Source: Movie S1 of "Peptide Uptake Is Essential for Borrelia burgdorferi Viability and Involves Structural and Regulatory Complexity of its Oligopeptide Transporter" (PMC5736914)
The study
The authors examine the system that Borrelia burgdorferi, the Lyme disease spirochete, uses to import short peptides. They built a strain in which the transporter's ATP-hydrolysing subunits (OppDF) are made only when the inducer IPTG is added, and compared it with wild-type bacteria in culture and in animals.

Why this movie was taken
It is the wild-type reference for the motility movies; the other two movies in the set show the mutant without inducer. The wild-type strain in the study is B31 5A18 NP1; the caption itself says only wild-type. Live spirochetes in BSK-II culture medium were filmed by dark-field light microscopy with a 40x objective (magnification x400). There is no stain or fluorescent marker: brightness is light scattered by the specimen. Single panel, 20 frames, 0.13775 s per frame, 2.755 s in total; the authors set playback to 10 frames/s. No clock or scale bar is visible in the frames, and other bright spots or rings are not identified by the paper.

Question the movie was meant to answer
What do the shape and movement of a wild-type spirochete look like over a few seconds?

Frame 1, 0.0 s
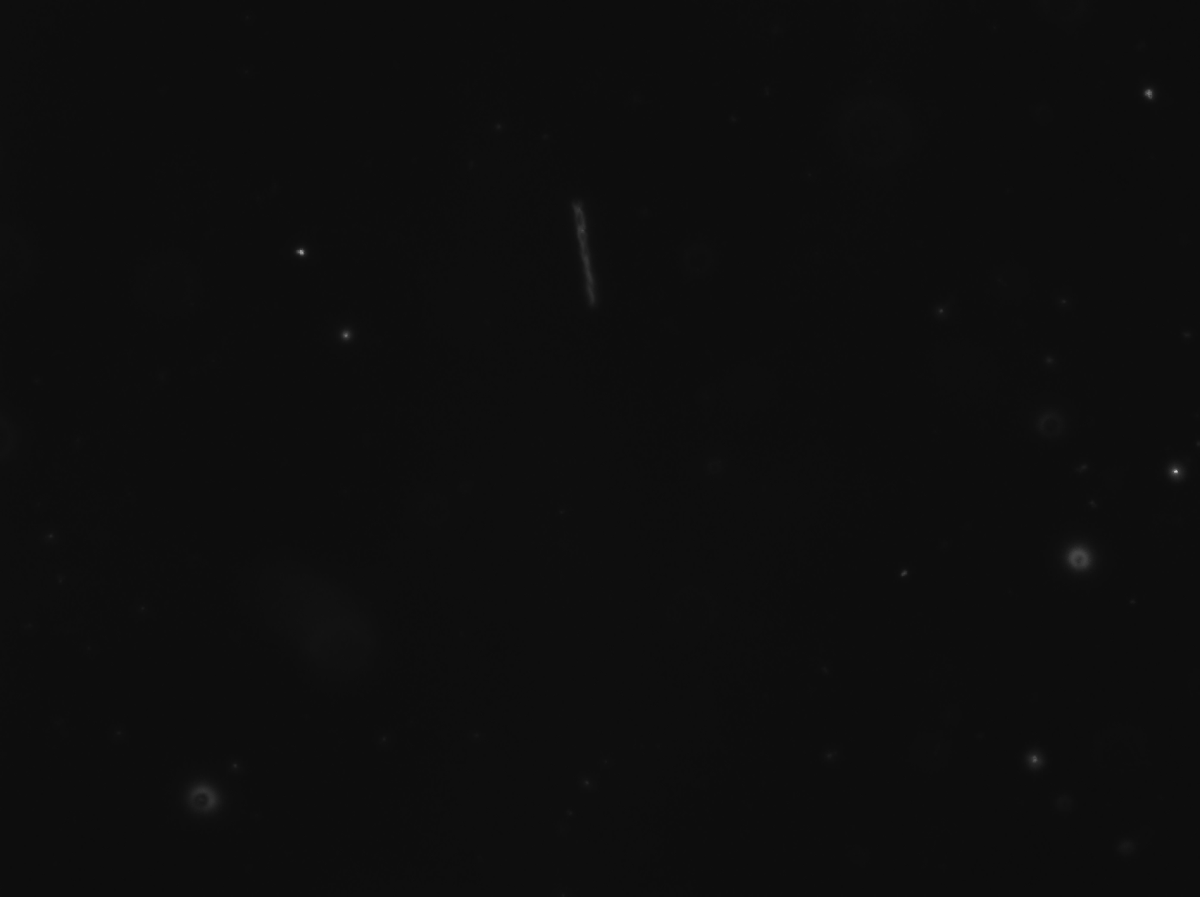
The system is a single wild-type *Borrelia burgdorferi* cell suspended in BSK-II medium, seen as one slender filament by the light it scatters. From other work, its cell cylinder is enclosed by an outer membrane, and bundles of flagella anchored near both poles run through the periplasm between them. These flagella act as both skeleton and engine: they bend the cylinder into a flat wave, and their ion-driven motors send that wave along the body, so the cell swims without external flagella. Coordinated rotation of the two bundles gives runs, and a mismatch gives flexing in place.

The spirochete encodes no pathways for making amino acids from scratch (PMC7822543) and depends on imported peptides. OppDF hydrolyses ATP to power that uptake, so losing it could starve growth, division and envelope building. This movie sets the normal shape and movement against which the depleted mutant is judged; the transporter itself is not visible.

At this moment the cell is extended along a nearly straight axis, neither folded nor rounded up. Its slightly uneven brightness may reflect the body wave, but individual turns are not clearly resolved, and one frame cannot show whether the motors are turning. The surrounding spots and rings are unidentified, probably medium particles at different focal depths, so I would not call them round-body spirochetes.

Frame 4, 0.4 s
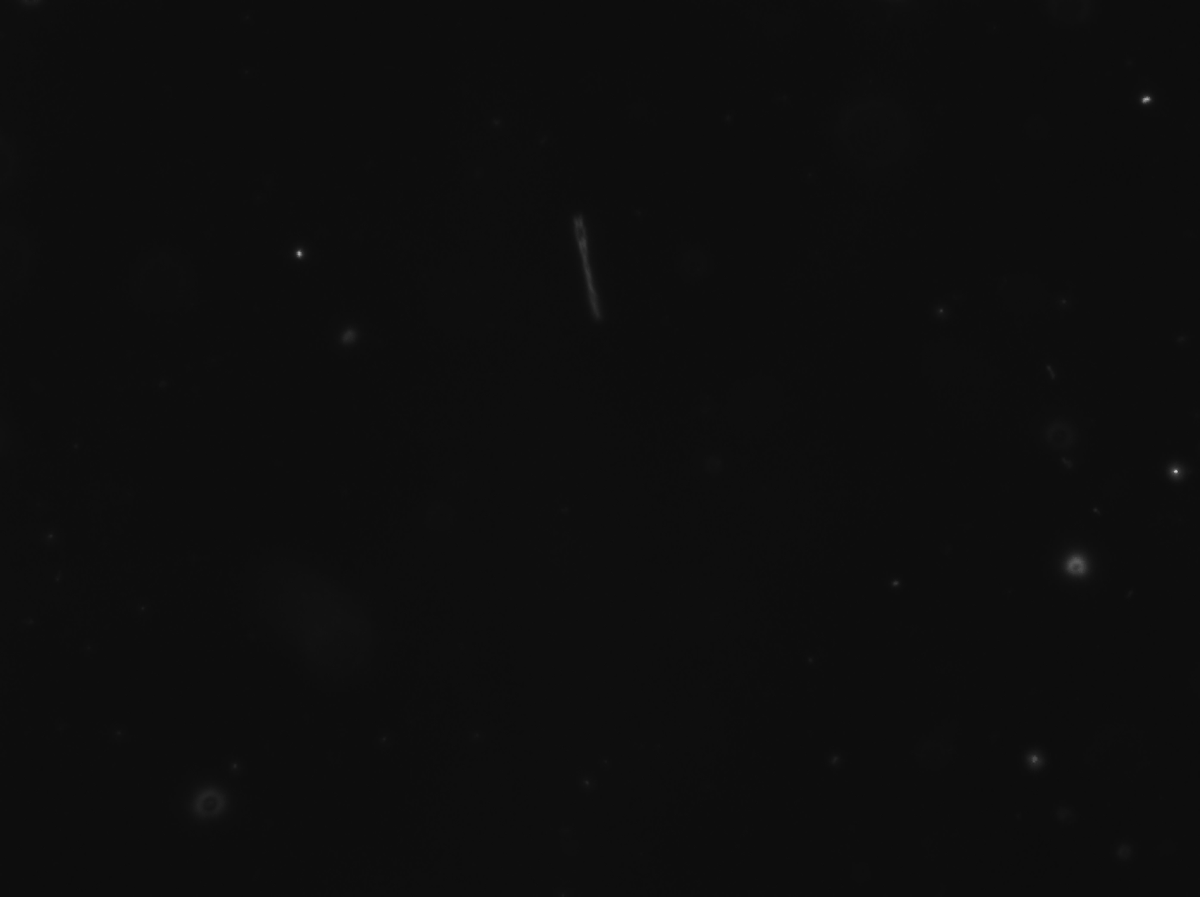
The spirochete's flagellar motors are evidently turning: its body changes shape within tenths of a second while the cell advances along its own axis. Starting almost straight, the cell develops distinct waves and a hook at one pole by 0.3 s, then looks nearly straight again at 0.4 s, with no pause in its advance. A flat wave that rolls as it travels could do this, looking wavy face-on and straight edge-on, though blur within an exposure could also hide the bends. The hooked end trails, and probably reflects flagella bending the flexible cylinder there.

Net displacement is about one seventh of a body length. Free particles wander in different directions but on average drift slightly the same way, by roughly a quarter of the cell's step, so weak flow adds a little to what is mostly swimming. For a typical 10–20 µm cell, that means several µm/s, close to the 4.25 µm/s reported for *B. burgdorferi* in culture (PMC2408724). The blurring suggests that the wave moves appreciably within an exposure, too fast for this frame rate to show its direction reliably.

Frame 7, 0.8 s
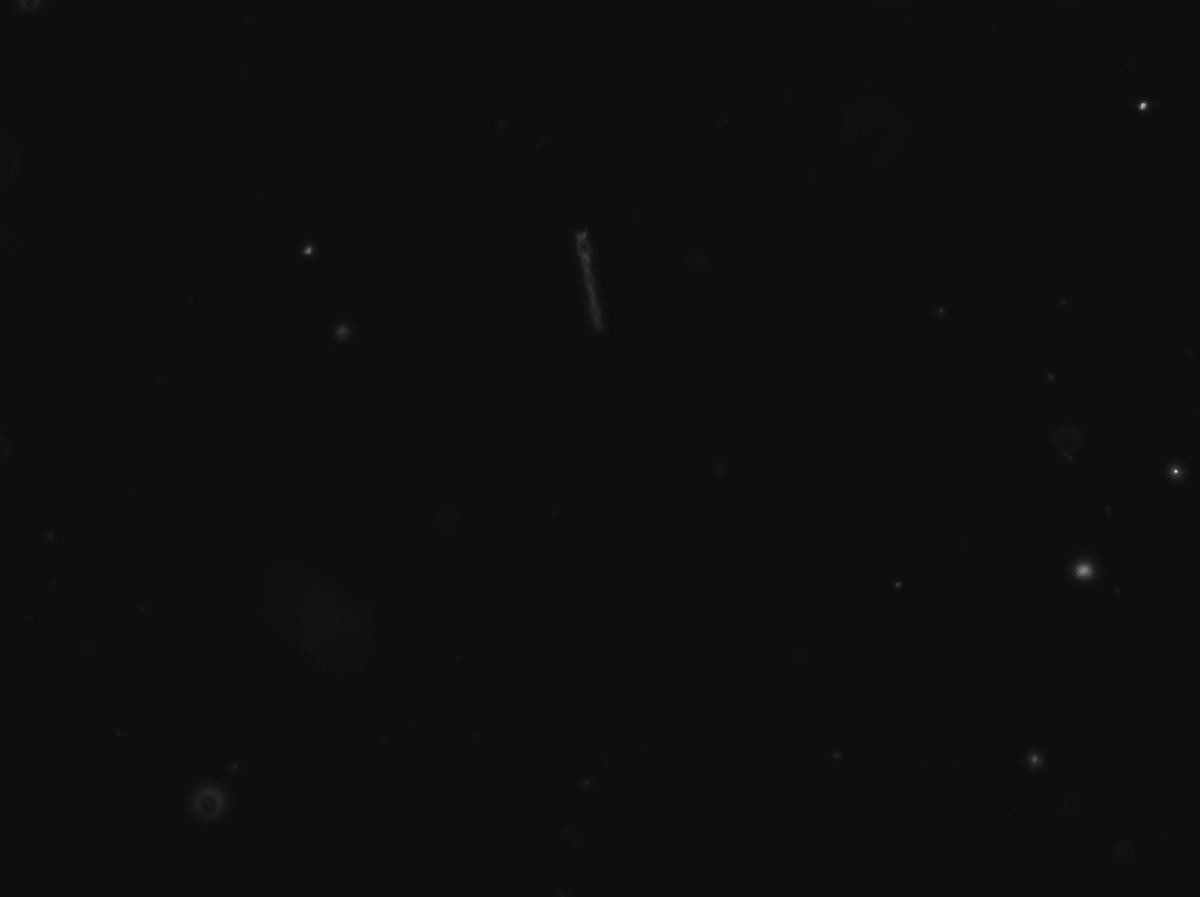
The spirochete keeps swimming in the same direction at about the same pace until 0.7 s, as expected if its two flagellar bundles stay coordinated, and then the run falters. The same pole leads, without reversal or a bend at mid-body, and the cell covers roughly an eighth of a body length. In the last step, to 0.8 s, the leading pole stalls while the trailing pole still comes forward, so the midpoint advances only about half as far as in each step before and the cell shortens by about 5%. Free particles show almost no shared drift in this interval, which strengthens the case for swimming over bulk flow.

The cell looks almost straight until 0.7 s, then shows fine undulations and a small loop at the trailing pole at 0.8 s. Progress during the straight-looking frames suggests that the wave continued, but was blurred or seen edge-on, rather than that the motors stopped. The trailing loop is probably the earlier hook turning with the body.

One nearby ring shrinks to a compact bright spot, supporting its reading as a particle moving into focus rather than a round-body spirochete.

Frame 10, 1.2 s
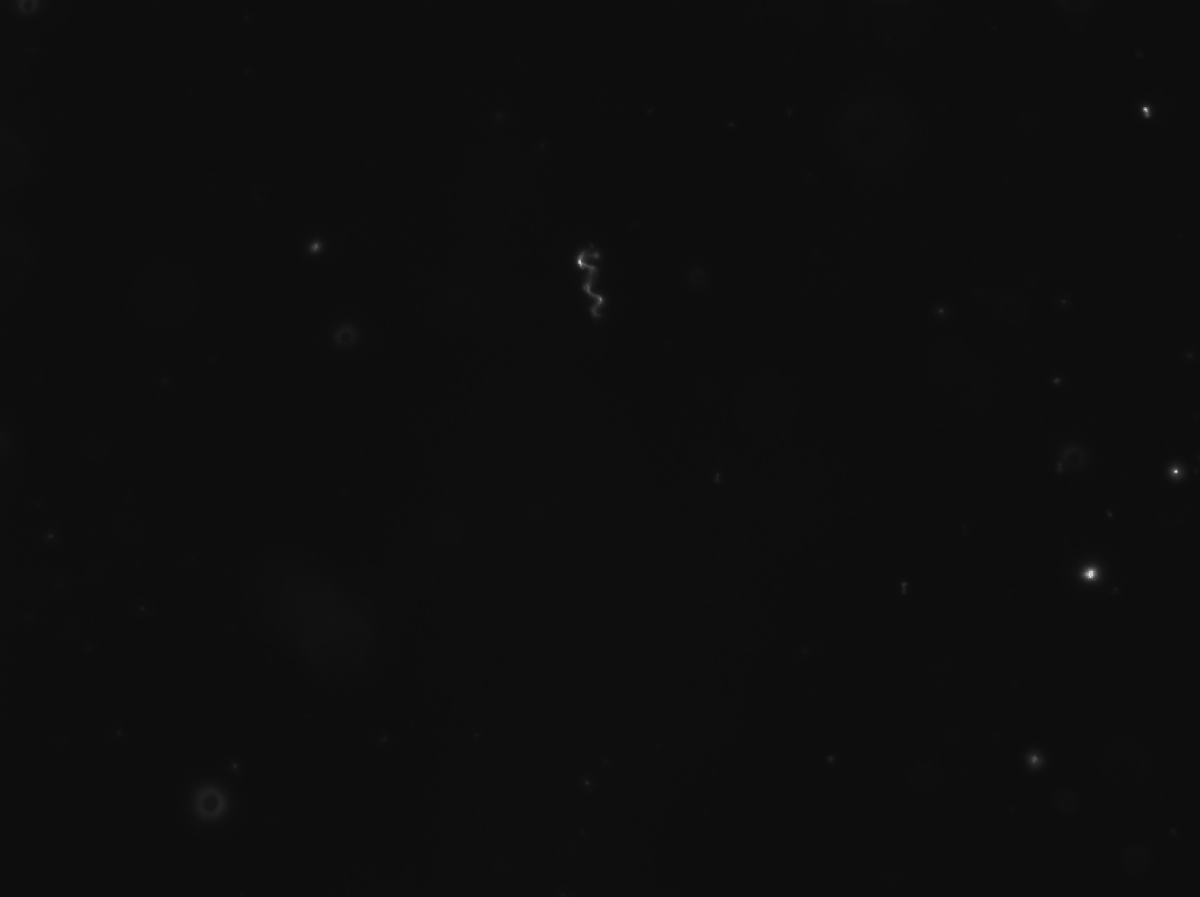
The spirochete has stopped running and is bending in place, probably a flex, in which the two flagellar bundles stop working together and their thrusts no longer add up. Its midpoint barely moves after 0.8 s, while the leading pole draws back and the trailing pole comes forward, shortening the cell by about a third end to end. The filament itself need not contract: deeper bends take up its length, although tilt out of focus could contribute.

From 1.0 s the body bends are sharply resolved, and at 1.0 and 1.1 s they look similar before deepening at 1.2 s, with the trailing hook curling further. The wave has probably slowed enough not to smear during an exposure. This favours blur over an edge-on view for the earlier straight look, and the 0.8 s "loop" may have been partly smeared beating. In other work, chemotaxis signalling controls the switch between runs, flexes and reversals; these frames cannot show what triggered it here.

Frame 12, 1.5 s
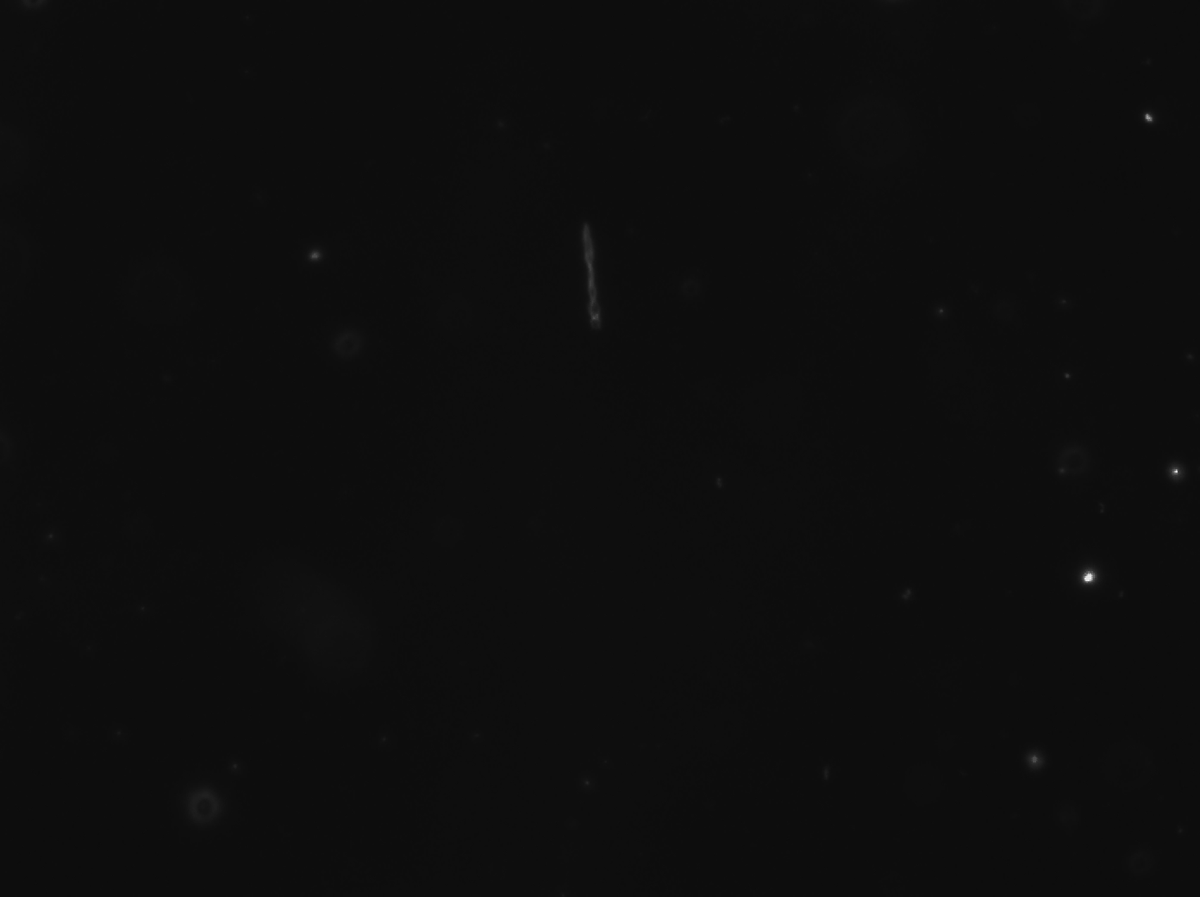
The spirochete's flagellar motors are probably driving a fast wave again, now beginning to push the cell back the way it came, while the deep bends of the flex have relaxed. By 1.4 s the cell has re-extended in both directions, regaining the roughly 30% of its end-to-end length it had lost. Such quick recovery supports the view that the cell cylinder bent rather than contracted, and fits an elastic body shaped by its periplasmic flagella.

At 1.4 and 1.5 s the body looks like a dim, narrow band with paired edges and finer internal crossings, rather than one sharp line. This is what a wave smeared within the exposure would produce, with the edges tracing its turning points. The broad, bright end has also changed poles: it now lies at the pole that led the first run, while the formerly hooked pole is slender and tapered.

Between 1.4 and 1.5 s both poles shift backward, and the midpoint has retreated by about a twentieth of a body length since 1.2 s. Free particles, on average, do not go with it. In other work a reversal follows when both bundles switch rotation (PMC5318424), so this is probably the start of one, though the step is still small.

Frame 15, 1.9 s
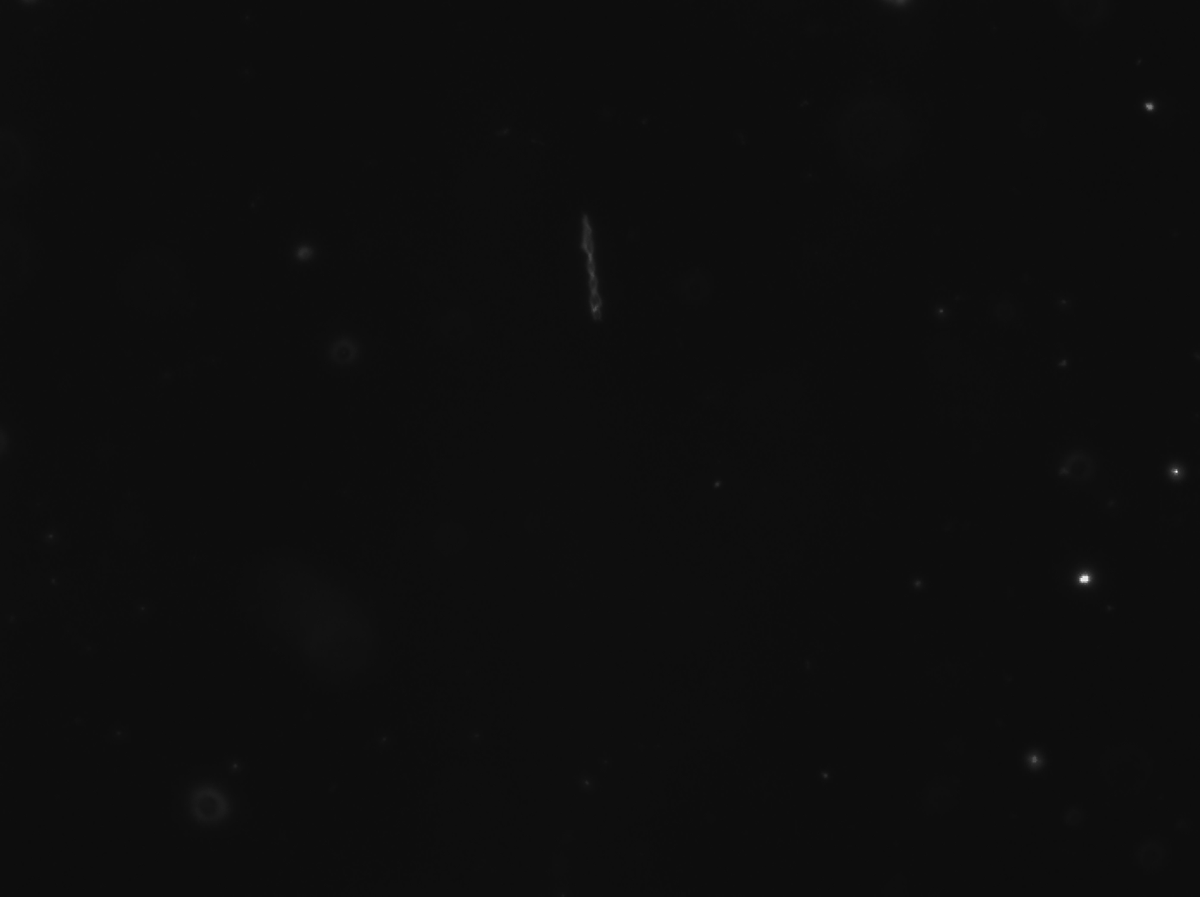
The spirochete has reversed: it now travels steadily back along its own axis while its flagella keep the body wave running, so both bundles have probably switched rotation and are pulling together again. The pole that trailed in the first run leads in each successive frame, and the cell covers roughly one twelfth of a body length, compared with about one seventh and one eighth in the two early intervals. The slanted crossings inside its paired edges persist and its length stays steady, as expected if the wave beats at a constant amplitude without another flex.

Several small particles move just as far, but on average they show almost no drift along the cell's axis, and a filament this long should diffuse less than they do. Steady axial progress therefore favours slow swimming over flow.

The brighter, broader end, probably hooked, trails again, although it is now the opposite pole from the one hooked in the first run. The bent end may therefore depend on which way the cell is driven rather than on a fixed difference between its poles.

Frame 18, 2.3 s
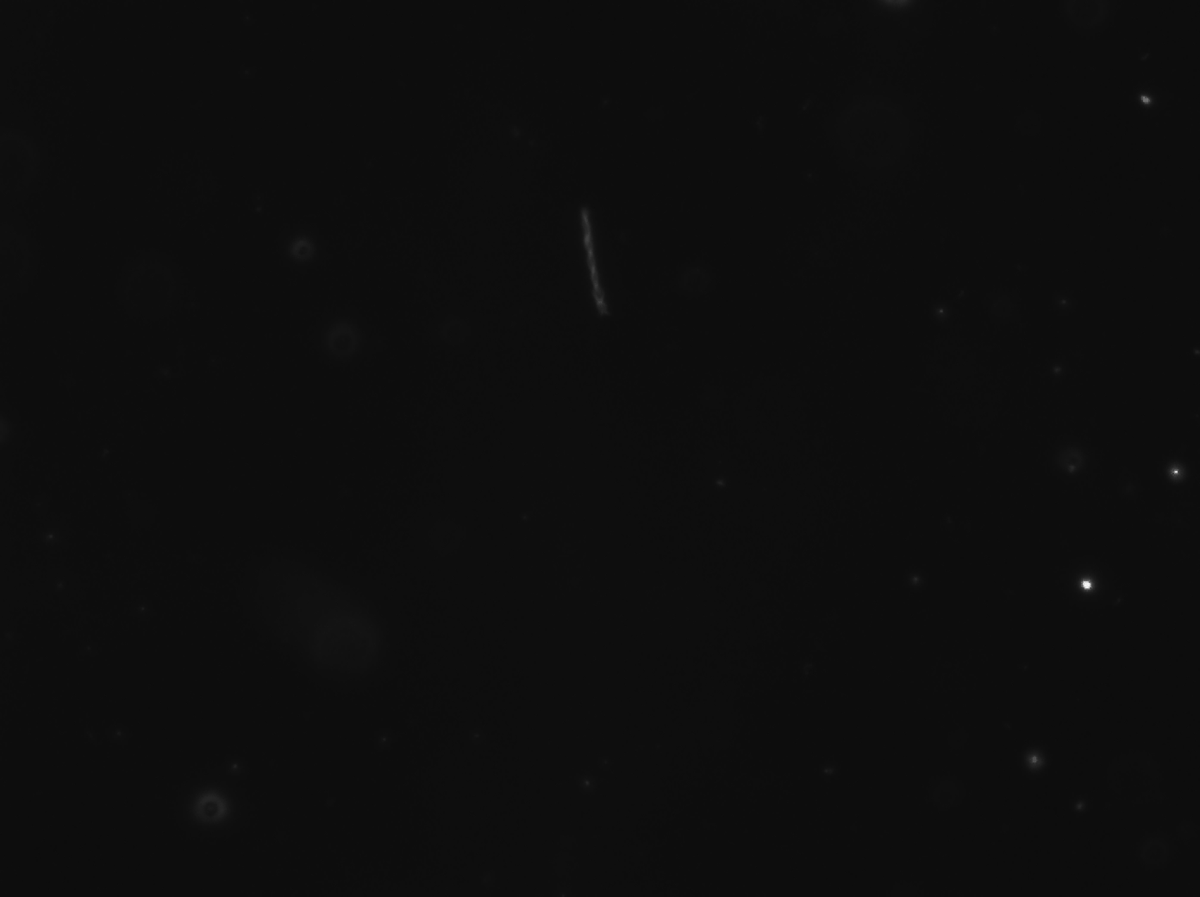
The spirochete's two flagellar bundles now produce little net travel on the return path, and the wave probably slows or pauses briefly around 2.2 s, then resumes. The cell moves toward the same pole by only about one eighteenth of a body length, mostly before 2.1 s. Free particles on average drift the same way by about half that distance, so this small step is weak evidence of swimming.

At 2.2 s the smeared band gives way to one sharp filament with several bends and a clear hook at the trailing pole, which confirms that the broad, bright trailing end was bent. By 2.3 s the band has returned. Unlike in the earlier flex, the cell keeps its full length, so this is probably a short hesitation of the motors. One frame could also catch the wave at a slow or face-on phase: the body showed waves and a hook at 0.3 s too, while the first run continued unslowed.

The trailing pole also swings sideways, turning the axis a few degrees and leaving the body gently curved. Uneven thrust from the hooked end could steer it this way; Brownian turning could contribute.

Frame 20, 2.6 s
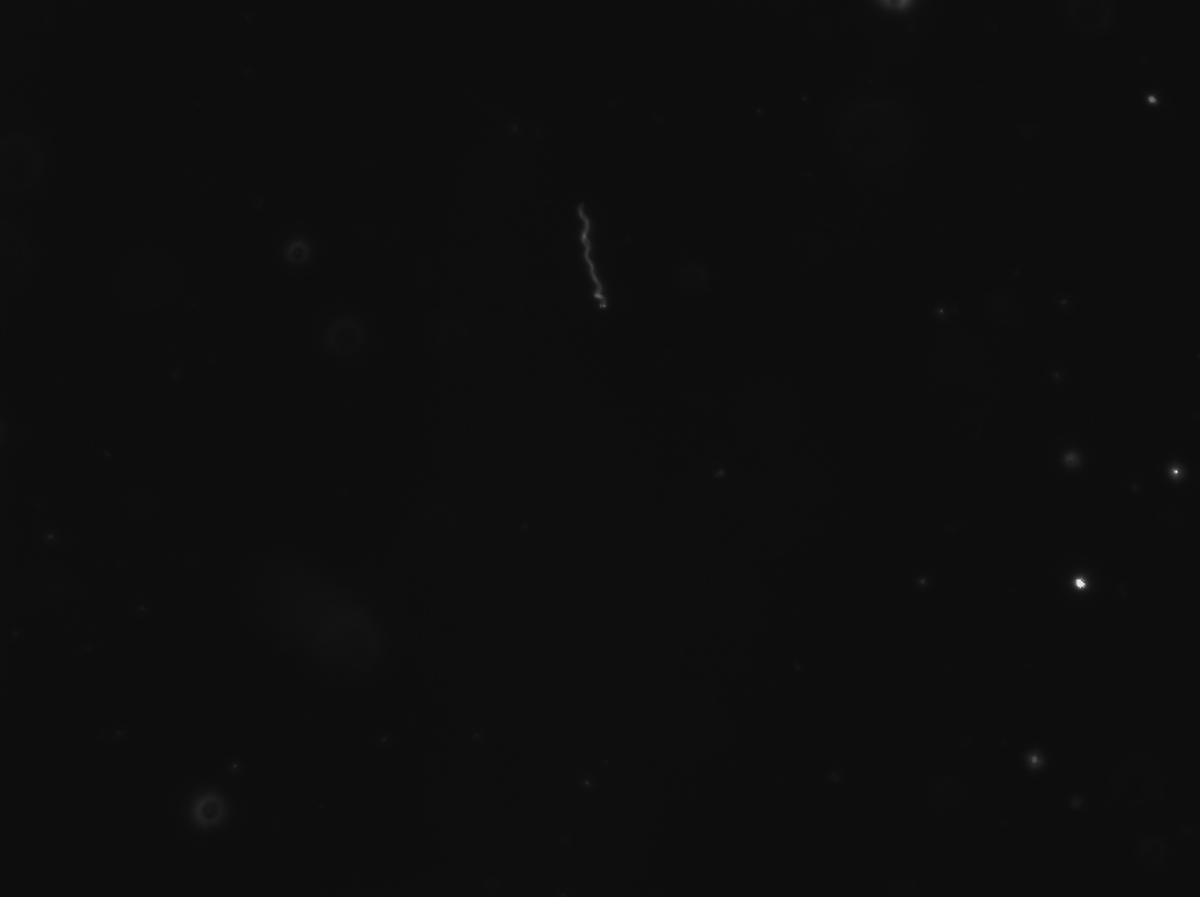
The spirochete's body wave probably slows again, so its flagellar motors may be working in bursts here rather than at a steady rate. The cell is a narrow band, already partly resolved into bends, at 2.5 s, and by 2.6 s it is one sharp filament with several bends and a hooked, bright trailing pole. Seeing this sharpening a second time within half a second makes a brief slowing of the beat likelier than one chance view at 2.2 s, though sparse sampling cannot exclude it.

The cell advances only about one twenty-third of a body length toward the same pole, no farther than some particles drift. Both poles still creep the same way after 2.5 s, and the cell keeps its full length, so there is no sign of another flex before the movie ends.

Over 2.6 s, this wild-type cell remains slender and flexible: it runs, bends in place, reverses and returns more slowly along almost the same path. It ends close to where it began, with its axis turned by only a few degrees.

